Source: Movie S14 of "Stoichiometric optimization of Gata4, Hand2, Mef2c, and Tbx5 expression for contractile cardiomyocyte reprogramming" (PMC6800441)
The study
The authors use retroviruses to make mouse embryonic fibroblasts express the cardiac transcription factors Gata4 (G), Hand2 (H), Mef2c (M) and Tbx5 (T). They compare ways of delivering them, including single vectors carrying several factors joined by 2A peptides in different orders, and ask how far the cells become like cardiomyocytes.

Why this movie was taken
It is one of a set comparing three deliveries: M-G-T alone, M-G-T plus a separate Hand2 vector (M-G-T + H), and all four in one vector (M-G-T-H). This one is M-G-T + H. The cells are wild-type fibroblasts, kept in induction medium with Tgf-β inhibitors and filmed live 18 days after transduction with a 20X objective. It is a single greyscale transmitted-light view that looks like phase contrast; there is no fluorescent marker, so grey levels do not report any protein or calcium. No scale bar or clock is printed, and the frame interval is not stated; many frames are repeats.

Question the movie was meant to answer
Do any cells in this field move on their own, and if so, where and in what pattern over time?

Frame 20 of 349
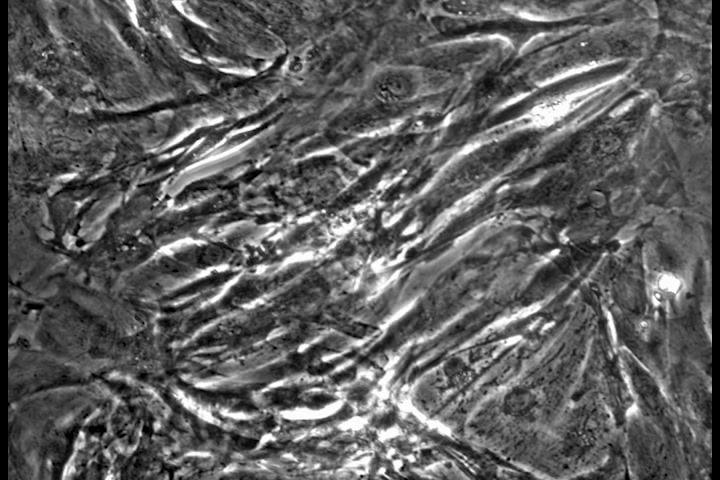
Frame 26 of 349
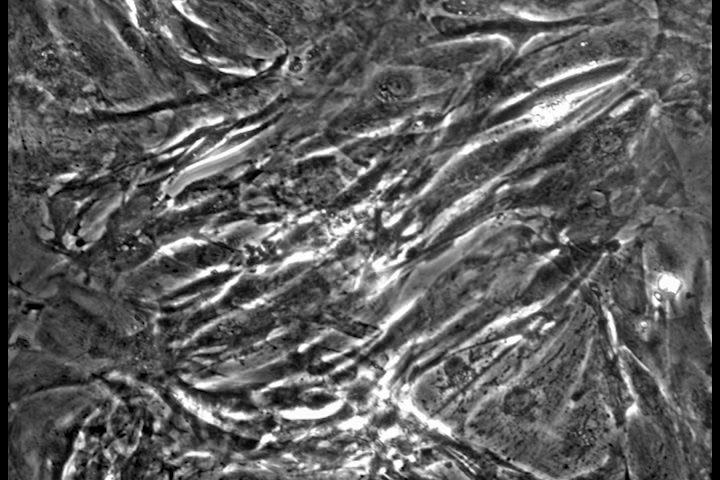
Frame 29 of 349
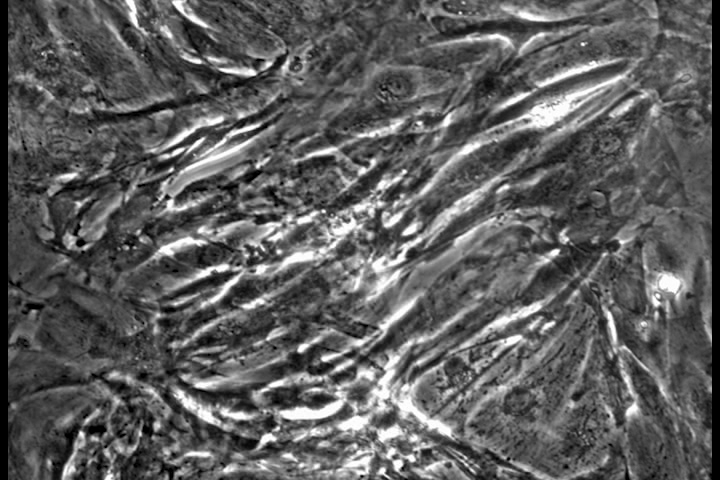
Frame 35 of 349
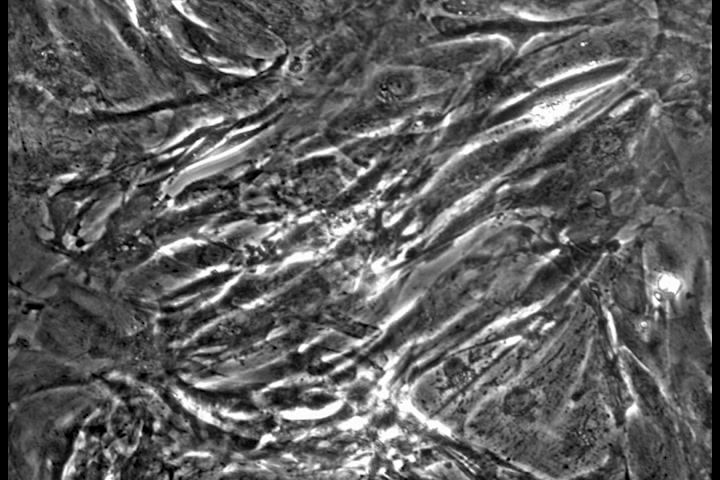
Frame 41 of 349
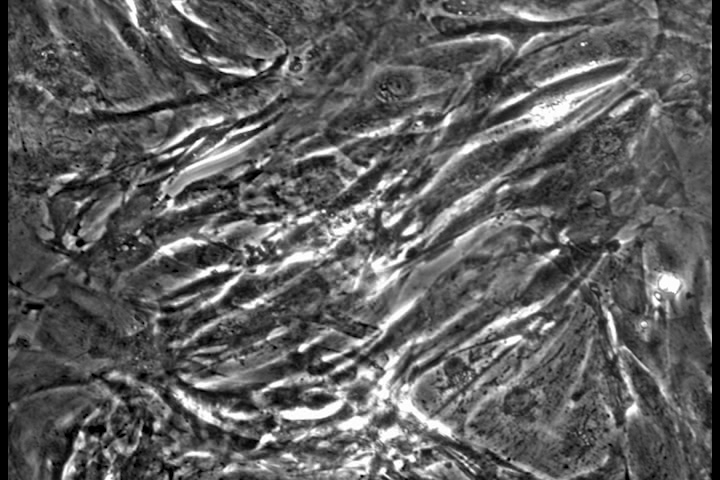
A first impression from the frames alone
One-way passage of contraction with strong-weak-strong-weak-strong responses at the margin. Seen: in five passages the side nearer the bundle shortens first and the margin follows one or two images later. Marginal shortening alternates (about 1.5, 1, 1.7, 1 and 1.8 pixels), while the leading side shortens by about the same amount each time. Known: mechanical or calcium alternans appears when a cell is driven faster than its calcium store or channels recover. Inference: this may be a very small conducting unit in an otherwise uncoupled culture, with a leader and a follower that recovers fully only every second cycle. The alternative is that the leader's pull triggers or drags the follower. Five passages are few, and sparse images could clip the peak of every second response.

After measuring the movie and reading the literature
Neighbouring heart-like patch skips every second beat
In one spot of a dish of fibroblasts pushed towards heart muscle, a beating patch was followed by contraction of its neighbour on beats 1, 3 and 5 but not on beats 2 and 4, when the neighbour was hardly more than tugged.

Missing first: there is no calcium, voltage or drug test, the frame rate is unknown, and the plot in supplementary Fig. S3 was not seen. The claim rests on one pair of territories and five beats.

Heart muscle works because each cell excites the next. The source paper counts beating spots in reprogrammed fibroblasts; in the passages read it does not ask whether they drive one another. In the upper-left corner of Movie S14 two neighbouring territories appear to do so, imperfectly.

The file is one clip of 39 distinct images shown three times. Drift is under 0.1 pixel, interlaced frames were removed, and two trackers agree.

The leading territory contracts five times, starting at the end nearer the bundle and reaching its far end about one image later. It shortens 1.0, 1.0, 1.0, 1.1 and 1.3 pixels. On 3 of 5 beats (1, 3, 5) contraction carries on into a second territory at the field margin, which shortens 1.5, 2.1 and 1.9 pixels, peaking about two to four images later. On 2 of 5 beats (2, 4) it shortens only about 0.2 pixel, and its far end moves 0.10 and 0.03 pixel against 1.0-1.3. Mapping failed against successful beats splits the corner in two with a sharp border.

The first reader was therefore right about the order and the strong-weak sequence, but measured at the border, where tugging softens the contrast. Beyond it the response is almost absent on alternate beats. That fits 2:1 propagation failure better than graded alternans. Passive drag fits the small movements, not the strong ones, in which the follower's ends approach each other and its far end moves later and further than the leader.

Why it fails is untested. Against simple prematurity, failures followed leader intervals of 7.9 (the longest) and 6.5 images, successes 7.7 and 7.5. An independent follower at half rate looks unlikely (0.7% in a post-hoc simulation), but three responses cannot exclude it. Deep calcium alternans also survives, and a small opposite movement before the far end contracts leaves stretch triggering open.

It is not clearly repeated: 0 of 4 testable movies. S13 conducts 3 of 3 beats without drop-out, S16 has one ambiguous candidate, S18 and S8 have none convincing, and S10 is too sparse.

Delay and failure between weakly coupled heart cells are long known. What is left as new is one spontaneous 2:1 pair among directly reprogrammed cells, which I did not find in print. Full-rate calcium or voltage recording, with gap-junction and myosin block, would settle it.

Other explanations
1. Graded mechanical or calcium alternans in the follower (first reader). For: strong-weak order at the margin. Against: beyond the border the weak beat at C is 0.10 and 0.03 px against 1.0-1.26. Very deep calcium alternans with voltage conducted every time cannot be excluded. About 0.13.

2. Independent pacemaker in the second territory at about half the leader's rate, or 1:2 phase-locked. For: only three beats. Against: A-to-C delay steady to 0.7 image; a randomly phased follower matched that in 0.7% of simulated trials (post hoc), and the spread is spatially ordered. About 0.13.

3. Passive drag only. Explains most of the weak marginal movement; fails for the 3 strong beats, in which C moves opposite to B2, later and further than the leader. About 0.02.

4. Sampling clip or file artefact. Half-widths of 1.7-2.7 images make it unlikely that a full response was missed at three sites on two beats; loop, interlacing and drift were checked. About 0.02.

Trigger remains open: C first moves 0.1-0.14 px the other way, compatible with stretch triggering but no proof.

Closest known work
Nearest: PMC12740972 (opened, passages), a review of ventricular cell pairs. Same: leader and follower; rising junctional resistance gives delay and then failed transfer; a fast-paced cell may miss every second beat or show 2:1 alternans. Differs: isolated or modelled cells, paced, electrical recording. Left as new: a spontaneous, unpaced 2:1 leader-follower pattern between two territories of directly reprogrammed fibroblasts, seen as movement in one pair over five beats.

PMC3123623 (opened, passages): cardiomyocytes joined by fibroblasts lose and regain synchrony, with delays of milliseconds. Differs: true cardiomyocytes, no 2:1 drop-out in the passages read, far shorter delays than here if this movie plays in real time.

PMC12900431 (opened, passages): 2:1 locking in a two-pacemaker parasystole model built on stem-cell heart spheroids. Differs: model and tissue scale.

PMC10209431 and PMC9067505 (abstracts only): atrial alternans.

PMC6800441 (opened): the source; beating counts only in what I read.

Searches returned no title or opening describing 2:1 propagation between directly reprogrammed cells; they match titles and abstracts only.

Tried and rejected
- 349 frames as more beats: rejected, three identical loops.
- Interlaced frames: removed.
- Drift: 0.08 px or less. The seam (frame 116 to 117) is a jump; no beat was counted across it.
- Tracker bias: second tracker and synthetic shifts agree. My first version of that check crashed. In a check a 'beat 4' value of 0.56 for C is spline overshoot at the window's edge, from the tail of beat 3; the measured value is 0.03.
- Irregular leader timing as the cause: not supported; the longest interval preceded a failure.
- 2:1 candidates elsewhere: S18 lags unsteady; S13's leader lies far from the followers; S16 ambiguous, possibly overlapping cells.
- S13's upper-left locus has one long gap, but the whole locus stops together, so it is a pause and not conduction block.
- A check returned no output; replaced by checks.

